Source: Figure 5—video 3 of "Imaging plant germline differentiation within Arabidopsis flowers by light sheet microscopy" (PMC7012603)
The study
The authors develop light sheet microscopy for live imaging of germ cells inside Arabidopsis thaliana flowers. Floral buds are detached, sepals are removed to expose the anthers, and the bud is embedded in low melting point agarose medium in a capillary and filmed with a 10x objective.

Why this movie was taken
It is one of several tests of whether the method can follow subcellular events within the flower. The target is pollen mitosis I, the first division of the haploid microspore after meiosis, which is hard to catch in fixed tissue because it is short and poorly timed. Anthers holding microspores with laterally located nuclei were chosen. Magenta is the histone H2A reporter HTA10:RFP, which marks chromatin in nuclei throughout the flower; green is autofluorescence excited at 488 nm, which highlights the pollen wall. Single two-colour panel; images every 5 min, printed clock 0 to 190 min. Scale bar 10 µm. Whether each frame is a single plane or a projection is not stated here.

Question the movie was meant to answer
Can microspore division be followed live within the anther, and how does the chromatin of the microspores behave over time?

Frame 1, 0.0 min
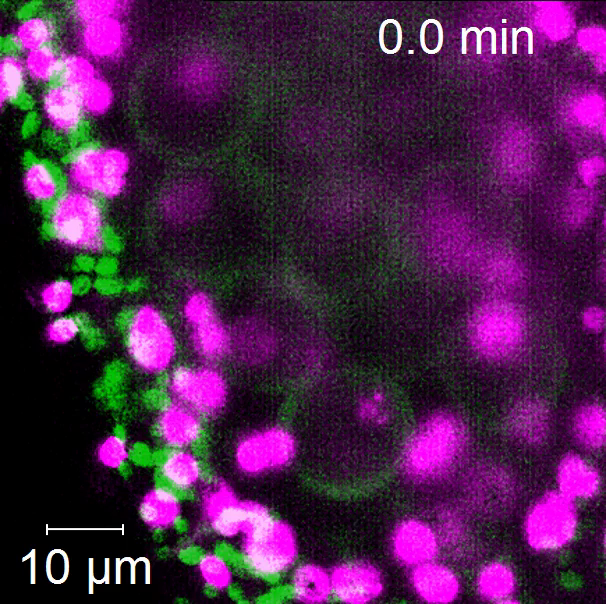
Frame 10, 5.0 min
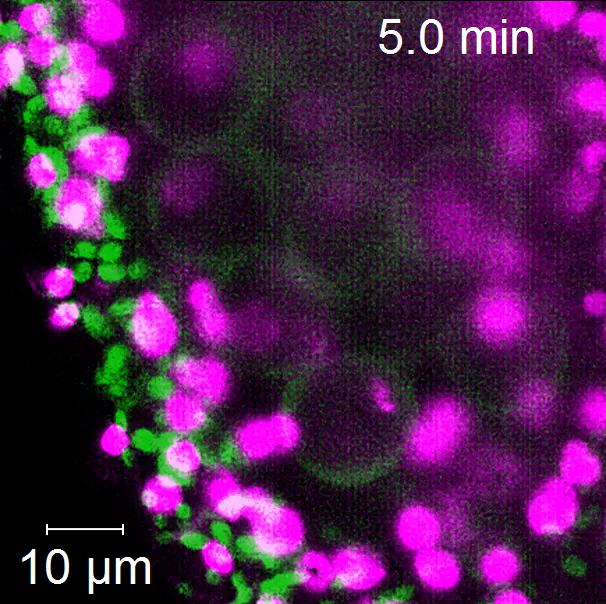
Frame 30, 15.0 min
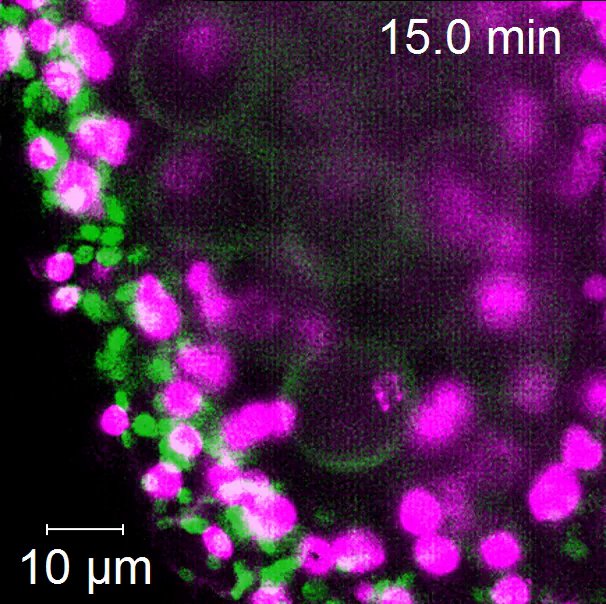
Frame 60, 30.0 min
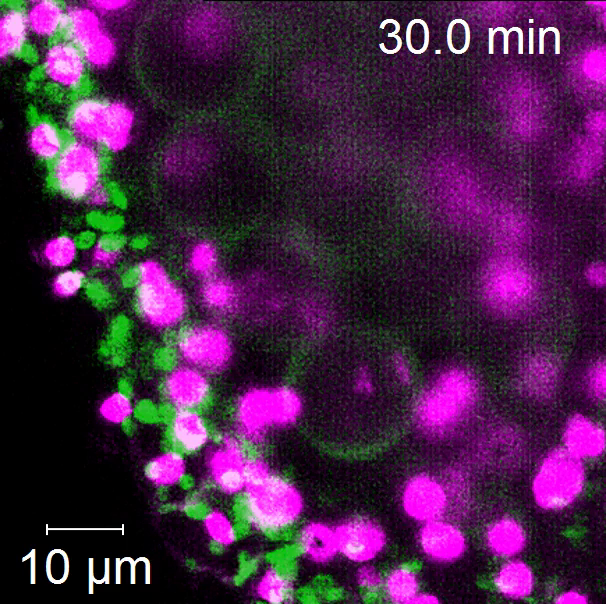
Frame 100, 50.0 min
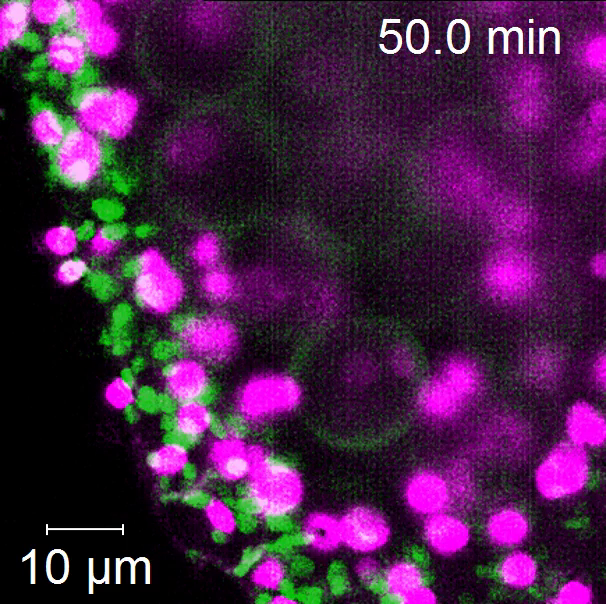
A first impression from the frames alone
Division order follows position in the locule, perhaps spreading outward from the first cell. Seen: the first microspore reaches its plate at 5 min. Its neighbour is compact near 75 min and the next cell along has a plate at 120 min. The suspected fourth, on the opposite side of the first, condenses at 160-175 min. The earlier notes report asynchrony but not this spatial order. A maturation gradient, local tapetal or nutrient supply, or a neighbour signal could produce it (inference). A simple one-way axial gradient fits poorly, because the fourth cell lies on the other side. With four cells, one of them ambiguous, chance is a serious alternative.

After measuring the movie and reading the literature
Pollen precursors divide at staggered times; pattern unproven
In one Arabidopsis anther three neighbouring pollen precursor cells divided about an hour apart in row order, but a probable fourth, nearest to the first, divided last, so these few cells do not show that division spreads through the anther.

What is missing comes first. The spatial claim needs timing of many cells in a whole locule, and a second locule; neither exists in this paper's movies. The test that could be run, time against distance for all four timed figures, found no association above chance, and with four cells it has almost no power. No cause was tested.

What is seen: after merging repeats into 39 time points and registering a 59 px drift, three clearly walled microspores divide in row order, 3 of 3. A reaches its plate at 5-10 min and anaphase at 15-20. B is compact at 60-75 and separates at about 80. C has a plate at 120-130 and anaphase at 135-140. B is somewhat earlier than the first reader wrote. Three cells fall in monotone order one time in three.

A fourth figure, D, condenses at 160-165 and seems to separate at 180-185. It lies 13.9 um from A, nearer than B (20.2) or C (40.0), yet it is last; distance and time correlate at -0.5 among B, C and D. That speaks against outward spread only if D is a microspore. Its contrast, size and sharpness match the others, and the paper puts tapetal mitosis much earlier, in diplotene. But a wall-ring test did not separate D from random places, and that test also misses known walls late in the movie. So D is a probable microspore. Without it, only B before C remains as support for spread, and A was already dividing when filming began.

At least four more walled cells could not be timed, and one body compacts out of focus. The clip appears to be a partial projection without drift correction (row match inferred).

As a check, meiosis II condensation in Figure 5 video 1 rises first in the lower locule and 6-9 min later above, in the direction of the authors' reported meiotic gradient. It does not speak for pollen mitosis.

The source calls neighbouring pollen mitoses relatively synchronous and plots only A. PMC10106640, opened, already reports mixed stages in one Arabidopsis anther near this mitosis. What remains is the live lag of about an hour between three adjacent cells. The best reading is ordinary asynchrony (about 0.75, inference), with a flank gradient next (about 0.15).

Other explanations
1. One-way gradient along the locule flank (A, B, C, then the top cell). For: A-B-C order, similar lags; top cell not seen dividing while in view. Against: D lies at -11.7 um along the axis, beyond A, and is last. Survives if D is not a microspore or belongs to another depth. About 0.15.

2. Spread outward from A. For: A is the first seen; B before C. Against: D, nearest, takes 165 min while C, about three times farther, takes 120; the movie starts with A already in prophase, so A is not shown to be the origin. If D is not a microspore this contradiction goes, and only B before C remains (a one in two event). Signal untested. About 0.05.

3. Local tapetal or nutrient supply. Untested: no cell size, tapetal state or nutrient measure. About 0.05.

4. Focus or drift artefact. Complete stage sequences in A, B and C make their times real; but drift is 59 px and depth is lost, so which cells are seen is biased. Affects sampling.

5. D is a tapetal nucleus. For: it abuts a bright body, and no wall ring is detected above random. Against: contrast 87 is like A-C (75-96) and size 3.9 um2 is like A-C (3.8-5.2); the paper places tapetal mitosis at the diplotene stage of meiosis, long before. A microspore is favoured but not proven.

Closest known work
Nearest opened: PMC10106640. Same: in one Arabidopsis anther near PMI and PMII, cells before, during and after mitosis coexist. Differs: stained, extracted pollen, without live times or positions. What is left as new is only the live lags of about 65 and 55 min between three adjacent cells; no spatial rule.

PMC7012603 (source, opened): same movie; relative synchrony at pollen mitosis and a base-to-tip gradient in meiosis, no order for pollen mitosis.

PMC13486159 (opened): Vicia faba, mixed stages within individual anthers; different species, no positions.

PMC13757103 (opened): Arabidopsis protocol that suggests comparing grains within a locule; no timing in passages returned.

PMC10114112 (not opened, abstract): tapetum and developing pollen symplastically isolated from meiosis onwards.

In the ten searches run I found no map of pollen mitosis I time by position; the search covers titles and abstracts only.

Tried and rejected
First full-field event scan was swamped by the printed clock and bright nuclei; masked and repeated. It finds A, B, C and D and no other clear in-focus division.

A firm refutation of outward spread by D was narrowed: the wall-ring test did not separate D from random centres, and the same test misses three known walled cells late in the movie.

The dim nucleus at the right of B brightens at about 15 min without splitting; not counted. The body near (460,228) is unstageable. If either is a dividing microspore, the order could change.

Reading the top cell as a later divider was rejected: its nucleus reaches the frame edge.

Meiotic band timing is coarse, with fixed boxes and smoothing; its lag steps between bands rather than rising smoothly, and it is used for direction only.

